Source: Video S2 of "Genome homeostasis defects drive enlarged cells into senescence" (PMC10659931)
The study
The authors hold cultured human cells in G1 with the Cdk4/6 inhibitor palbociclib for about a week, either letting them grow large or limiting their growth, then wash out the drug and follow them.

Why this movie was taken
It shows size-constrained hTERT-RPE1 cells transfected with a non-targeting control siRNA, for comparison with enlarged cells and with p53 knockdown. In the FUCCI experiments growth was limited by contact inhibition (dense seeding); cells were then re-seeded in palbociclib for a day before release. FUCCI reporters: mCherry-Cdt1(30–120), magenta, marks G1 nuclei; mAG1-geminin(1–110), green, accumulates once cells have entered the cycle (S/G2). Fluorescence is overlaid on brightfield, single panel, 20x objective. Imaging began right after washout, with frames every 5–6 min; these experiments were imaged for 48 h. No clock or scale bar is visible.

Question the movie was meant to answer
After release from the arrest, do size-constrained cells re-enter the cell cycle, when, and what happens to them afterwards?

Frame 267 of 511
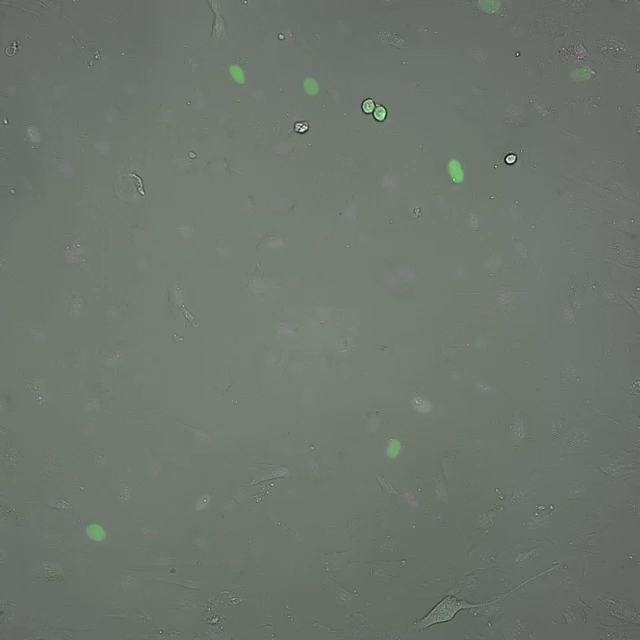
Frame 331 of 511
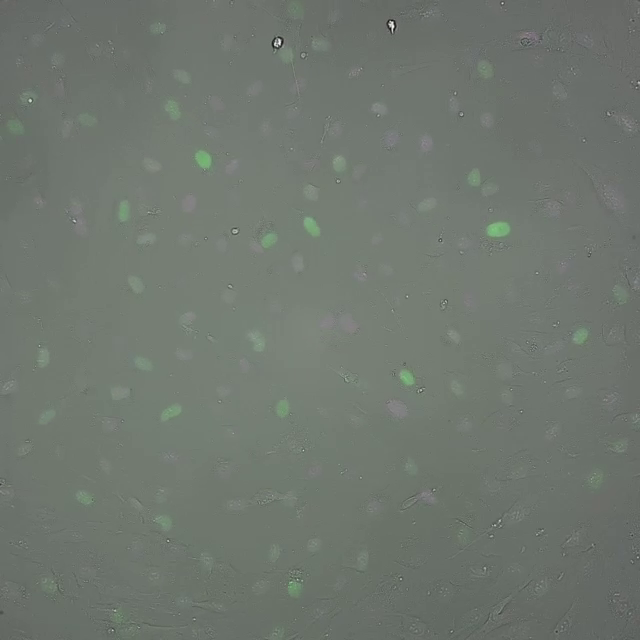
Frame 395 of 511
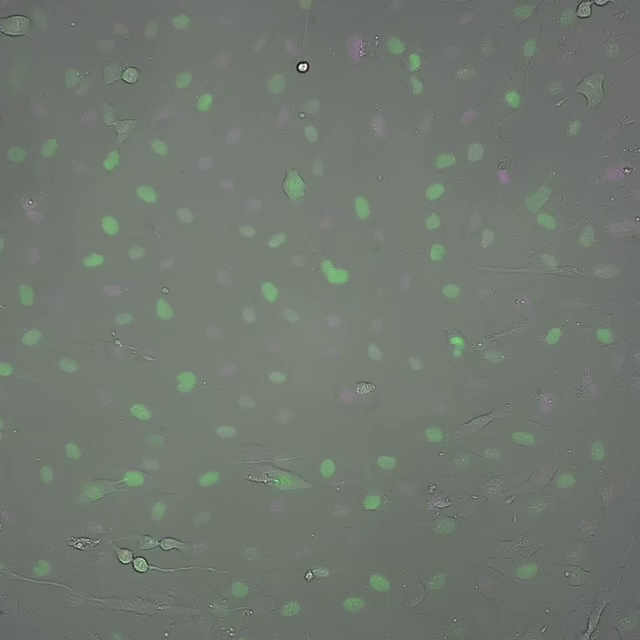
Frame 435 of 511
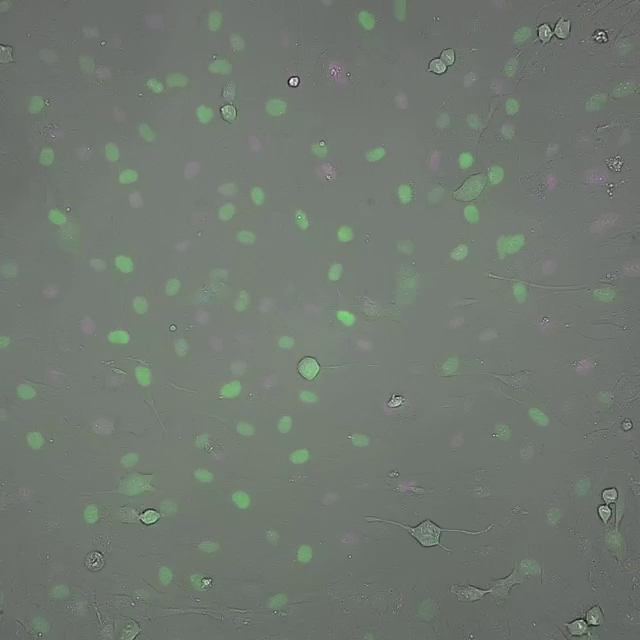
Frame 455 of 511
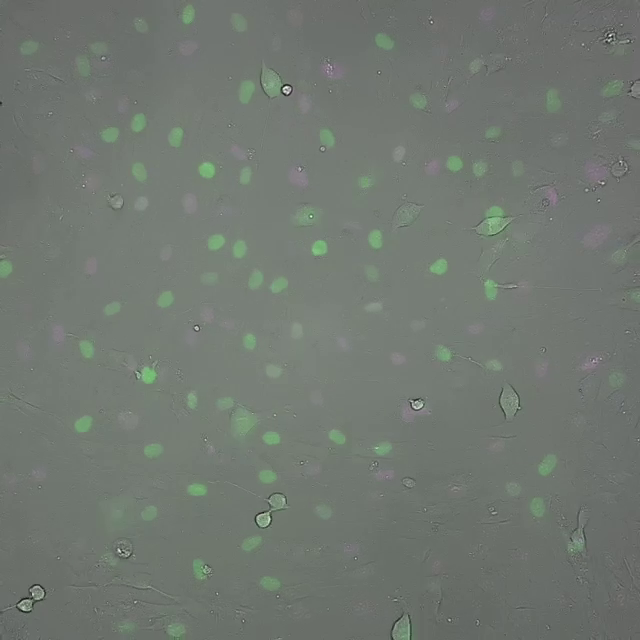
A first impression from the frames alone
Two long-delayed nuclei lose geminin over hours without nuclear breakdown. Seen: both nuclei stay intact and geminin-bright long after the first mitotic wave. The right one then fades over several hours, and the left one drops by about two-thirds over about 3 h later. Neighbours stay bright, so bleaching or focus is unlikely. Mitotic cells in this movie lose geminin within tens of minutes, so this loss is much slower and happens inside a closed nucleus. Inference: partial or gradual APC/C-Cdh1 reactivation in G2, giving a 4N G1-like state. Known: p53-dependent G2 reversion occurs in RPE1 cells after long palbociclib arrest (PMC8922273). Seeing it in size-constrained cells would mean limiting growth does not fully prevent it.

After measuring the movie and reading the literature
Rare small cells leave G2 without dividing
In one movie of size-limited human cells, two nuclei slowly lost the S/G2 colour without dividing and turned toward the G1 colour, and a third probably did; the paper already plots this rare "G2 slippage" for such cells.

The tests that would fix the cause cannot be run here: the movie has no DNA dye, p21, Cdh1 or damage marker. The G1 size of the slipping cells could be estimated only roughly for one nucleus. What follows is about the event, not its cause.

The event is real. The right-hand straggler becomes geminin-positive near frame 92 and holds a high plateau to about frame 320. It then falls from 90% to 10% between frames 325 and 391, about 6 h at an inferred 5.6 min per frame. It stays a closed oval, and a weak gray-pink G1 signal comes up. The left-hand nucleus loses about 70% over frames 384-432 without rounding, but leaves the field with no clear magenta return, so it is only probable. A third nucleus that the first reader missed, near (416,483), fades from frame 215 to 263 and then stands plainly magenta to frame 320.

Mitosis looks different in the same movie: 41 mitosis-like tracks fall from 90 to 45% in a median of 2 frames, against 36 and 27 for the two clear cases. Neighbours hold or brighten, although only one bright neighbour could be tracked for the right nucleus.

The count is two clear and one probable event in one field, against a peak of 77 geminin-bright nuclei. In the enlarged siControl movie there were two clear cases and one at the edge. None of the hits in the cycling or p53-knockdown movies was slippage. With events this rare and an incomplete search, those zeros agree with p53 dependence but do not test it.

The best reading is exit from G2 to a G1-like state without mitosis. RPE1 FUCCI work shows the same slow geminin loss after p21 rises in G2, then Cdt1 return (PMC12316910). APC/C-Cdh1 and 4N content remain inference.

It is already in the source paper. Figure 1I plots a thin G2-slippage slice for contact-inhibited cells, though the text later says these phenotypes are seen only in enlarged cells. Supplementary Figures S1 and S2 do not plot slippage. Reversion from S/G2 after long palbociclib arrest was also known in RPE1 cells (PMC8922273).

Whether the slipping cells were simply the larger ones is open: the right nucleus was at about the 55-79th percentile in most frames sampled before green onset, with one outlier at 99th. I score this as ordinary and low in interest.

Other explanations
1. Bleaching, focus, illumination: neighbours hold or rise, though only one bright neighbour could be tracked for the right nucleus. About 2%; about 10% for the left nucleus's last points at the edge.
2. Missed mitosis or track swap: one continuous oval without rounding in closely spaced frames. Not every frame was viewed. About 2%.
3. Dying or leaking nucleus: smooth, motile, intact; magenta returns in two. About 3%.
4. Lower reporter synthesis rather than degradation: not excluded; Cdt1 return argues against it. About 10%.
5. The cells had escaped the size limit: open. The right nucleus was at the 77-79th area percentile before green onset (frames 41-91, with one outlier of 99th at frame 61) and 55-64th at frames 21-31; this back-track was not checked by eye, and the extra nucleus could not be traced to G1. Later both rank at the 71-89th percentile of green nuclei. So moderately large, not shown to be extreme. Fig. S1K and S2F show the contact-inhibited distribution with a tail toward larger volumes.
6. Swapped video (this is siP53): file order argues against. About 5%; it would contradict p53 dependence.

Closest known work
PMC10659931 (source, opened): same event in the same condition, plotted in Fig. 1I. Left over: per-nucleus kinetics, not found in the text read.
PMC8922273 (passages opened), nearest outside paper: RPE1-FUCCI after 4-7 d palbociclib revert from S/G2 to G1-like, abolished by p53 loss (16% after 4 d). Differs: no size constraint in the passages read.
PMC12316910 (passages opened): same slow kinetics with p21 rise and Cdt1 return. Differs: damage or Nutlin instead of arrest release.
PMC5418196, PMC6156224: abstracts only; p21-dependent exit from G2 after damage.
Nothing new remains beyond a count in one field and its kinetics.

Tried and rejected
First automatic track of the right nucleus swapped cells at frames 155-163; corrected. Automatic slow-loss search in five movies: 18 hits (4, 7, 1, 3, 3), all viewed; most were mitoses or linking errors, one a rounded dying cell. Main track 78 rejected as mitosis; main track 131 fades only on leaving the top edge, not counted. Search missed the left nucleus. One match of the left nucleus at frame 412 hit another object (distance 14.8 px) and was dropped. G1 back-tracking worked only in part for the right nucleus and failed for the extra one.

